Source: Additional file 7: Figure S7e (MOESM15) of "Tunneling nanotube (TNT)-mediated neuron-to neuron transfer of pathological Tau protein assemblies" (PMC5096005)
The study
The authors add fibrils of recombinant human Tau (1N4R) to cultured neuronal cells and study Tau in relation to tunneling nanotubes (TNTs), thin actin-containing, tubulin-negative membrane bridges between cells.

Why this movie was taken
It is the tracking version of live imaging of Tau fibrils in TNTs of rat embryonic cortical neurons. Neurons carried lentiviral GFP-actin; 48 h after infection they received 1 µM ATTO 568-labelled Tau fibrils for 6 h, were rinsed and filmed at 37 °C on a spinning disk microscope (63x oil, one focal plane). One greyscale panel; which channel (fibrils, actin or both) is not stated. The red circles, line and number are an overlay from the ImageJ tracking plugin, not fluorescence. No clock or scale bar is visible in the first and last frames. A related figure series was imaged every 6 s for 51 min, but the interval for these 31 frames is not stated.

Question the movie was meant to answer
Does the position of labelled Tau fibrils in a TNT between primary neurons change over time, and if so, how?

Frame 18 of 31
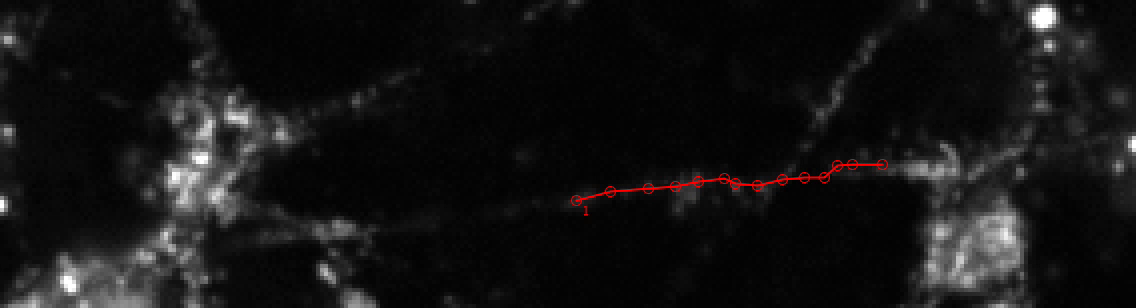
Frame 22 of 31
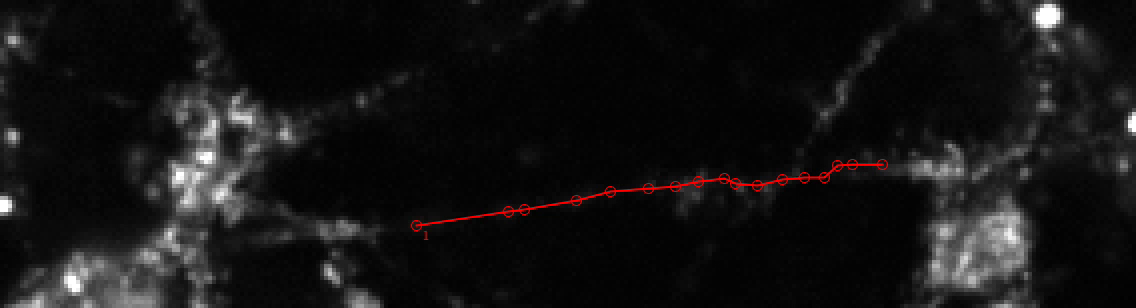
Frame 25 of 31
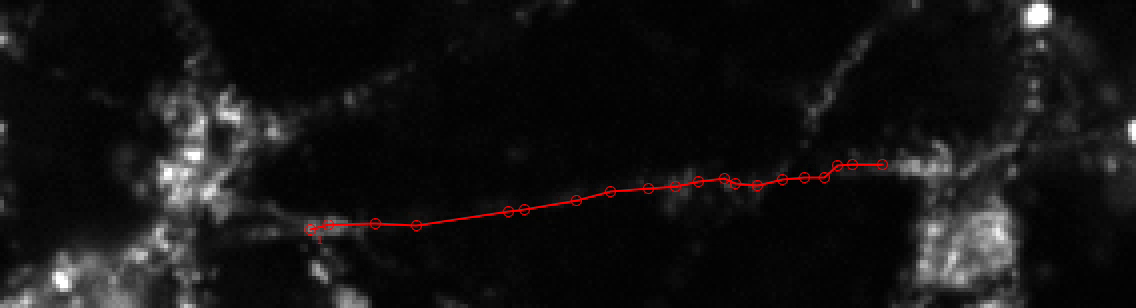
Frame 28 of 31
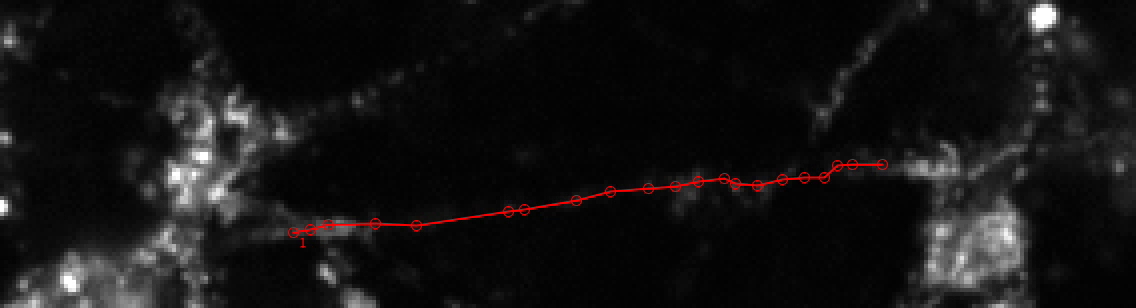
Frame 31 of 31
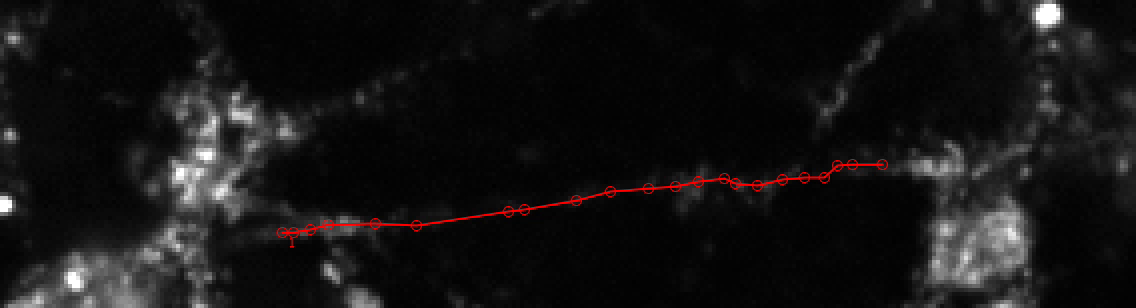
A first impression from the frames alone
A stationary Tau bead sits at the track's final position before the tracked cargo gets there. Seen: in the close-up of frames 22-25 a compact Tau bead is already on the lower strand, while the track still ends farther back, at or before the patchy process. It holds its place relative to the cluster's brightest spot. By eye, the offset between that spot and the track's endpoint in frames 30-31 is nearly the same as the offset to the bead. A weaker smear is present near there in some earlier frames. Inference: the last tracked step probably switches onto a standing deposit. Alternatively, this is a preferred stopping site where an earlier Tau particle had halted and the tracked one later joined it. The second reading would mean a repeated stop just short of the cell, which could be a gate such as a change of actin to microtubule track, a septum or a closed contact.

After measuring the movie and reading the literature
Tracked Tau endpoint sits on a parked bead
In one recording, the last position of a Tau particle's published track falls on a bead already parked there some 14 frames earlier, and that bead does not brighten when the marker lands, so the final step probably jumps onto the wrong particle.

What could not be tested comes first: no marker follows the cargo through the bright patch, there is one focal plane, and no membrane, tubulin or junction stain. So the cause of any stop is untested. The claim concerns one track in one recording.

The movie follows fluorescent Tau fibrils along a thin bridge between two rat neurons. The first reader noticed that the track ends on a bead already in place. The paper's other files allow a check, because MOESM14 is the same recording without the overlay and MOESM13 the same in colour.

The bead is real. After removing jitter, a kymograph of the lower strand shows a compact spot near x 70 from frame 15, steadiest in frames 19-26. The marker gets there in frame 29. Before frame 15 the strand is smeared and brightest about a micrometre farther from the cell, so the bead is parked for half of the movie, not all of it.

If the cargo had joined the bead, the bead should have gained the cargo's light. The cargo's own excess was measured along the bridge and the predicted gain is absent: the bead ends about seven standard deviations below the prediction in both encodings. This assumes that the cargo does not dim. The bead seems to fade in MOESM14 but not in MOESM13, so I claim only no rise.

Meanwhile a second spot appears at x 75 in frame 27, under the marker, and remains a separate peak in 5 of 5 final frames in MOESM14 (3 of 5 in MOESM13). The simplest reading is that this is the tracked cargo and that the marker left it for the bead. Evidence against that identity: a similar two-peak pattern was present in 10 of 14 early frames in MOESM14, and the rise is larger than the cargo's typical light. Local flicker of two standing deposits is a serious rival. Under either reading the endpoint is a standing deposit.

The reader's first inference is therefore supported as probable; the second, a gate where cargo joins an earlier particle, is not. Queueing behind parked cargo is already known in axons.

It does not repeat: 0 of 1 independent tracked movie. The paper does not discuss the endpoint; Fig. 6b stops before it, and the kymograph panel S7f never displayed in three attempts. Tau movement along the bridge is not challenged. Only the final step, roughly 1.2 um, should not be read as delivery.

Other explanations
1. Flicker of a strand between two standing sites at x 70 and 75, from focus or strand movement, with the cargo lost in the patch (about 22%). For: the exchange at f14-15 and the early two-peak frames. Against: the rise coincides with the marker in f27; weak correlation with frame shift (r -0.08, -0.25; sub-pixel phase 0.34). Even here the endpoint is on a standing deposit.
2. Cargo joined the bead (about 5%). Against: no rise. Survives only if the cargo dimmed.
3. Bead left and cargo replaced it (about 6%). For: bead weakens in f30-31 in MOESM14. Against: two peaks coexist in 5 of 5 frames; no fall in MOESM13.
4. Registration or compression artefact (about 2%): residual under 0.5 px; pattern in three encodings of one source.
Separate weakness: f21 to f22 jumps 24 px (median step 3.9), with no spot at the f21 tip (z 0.8); spots at f22 (z 4.7) and f23 (z 8.8) allow a fast run. An earlier swap is possible, not shown.

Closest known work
Nearest: PMC7873188 (opened, passages). Synaptic vesicle precursors stalled before imaging stay in place, and the authors exclude these sites because a motile vesicle may pause there due to the stalled one. Same: parked and moving cargo confound each other at one site. Differs: vesicles on microtubules in C. elegans; here Tau in a presumed TNT. Left as new: only that this one published track ends on such a deposit.
PMC6823667 (review, opened, passages): stationary cargo and actin-rich regions impede moving cargo.
PMC10645962 (opened, passages): cargo traffic jams at cytoskeletal intersections.
PMC6341166 (opened, passages): neuronal TNTs as open-ended bundles, one closed tip seen; no parked deposit in the passages read.
PMC7721367 (opened, passages): Tau aggregates in TNTs; no stop site in the passages read.
PMC5096005 (source, opened): same recording; endpoint not discussed.

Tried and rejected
Jitter as cause. Overlay hiding the bead (untracked MOESM14 used). Actin structure at the bead: the actin kymograph has its bright feature at x about 62-66, none at 70. Merger by added intensity (negative, with expected gain measured). A fall in bead brightness: dropped, since MOESM13 shows none. A slower true cargo moving x 125 to 110 in f21-31: weak (z 2-3.9), over permanent spots. Frame interval from Fig. 6b stamps: inconsistent by eye, so no speeds given.

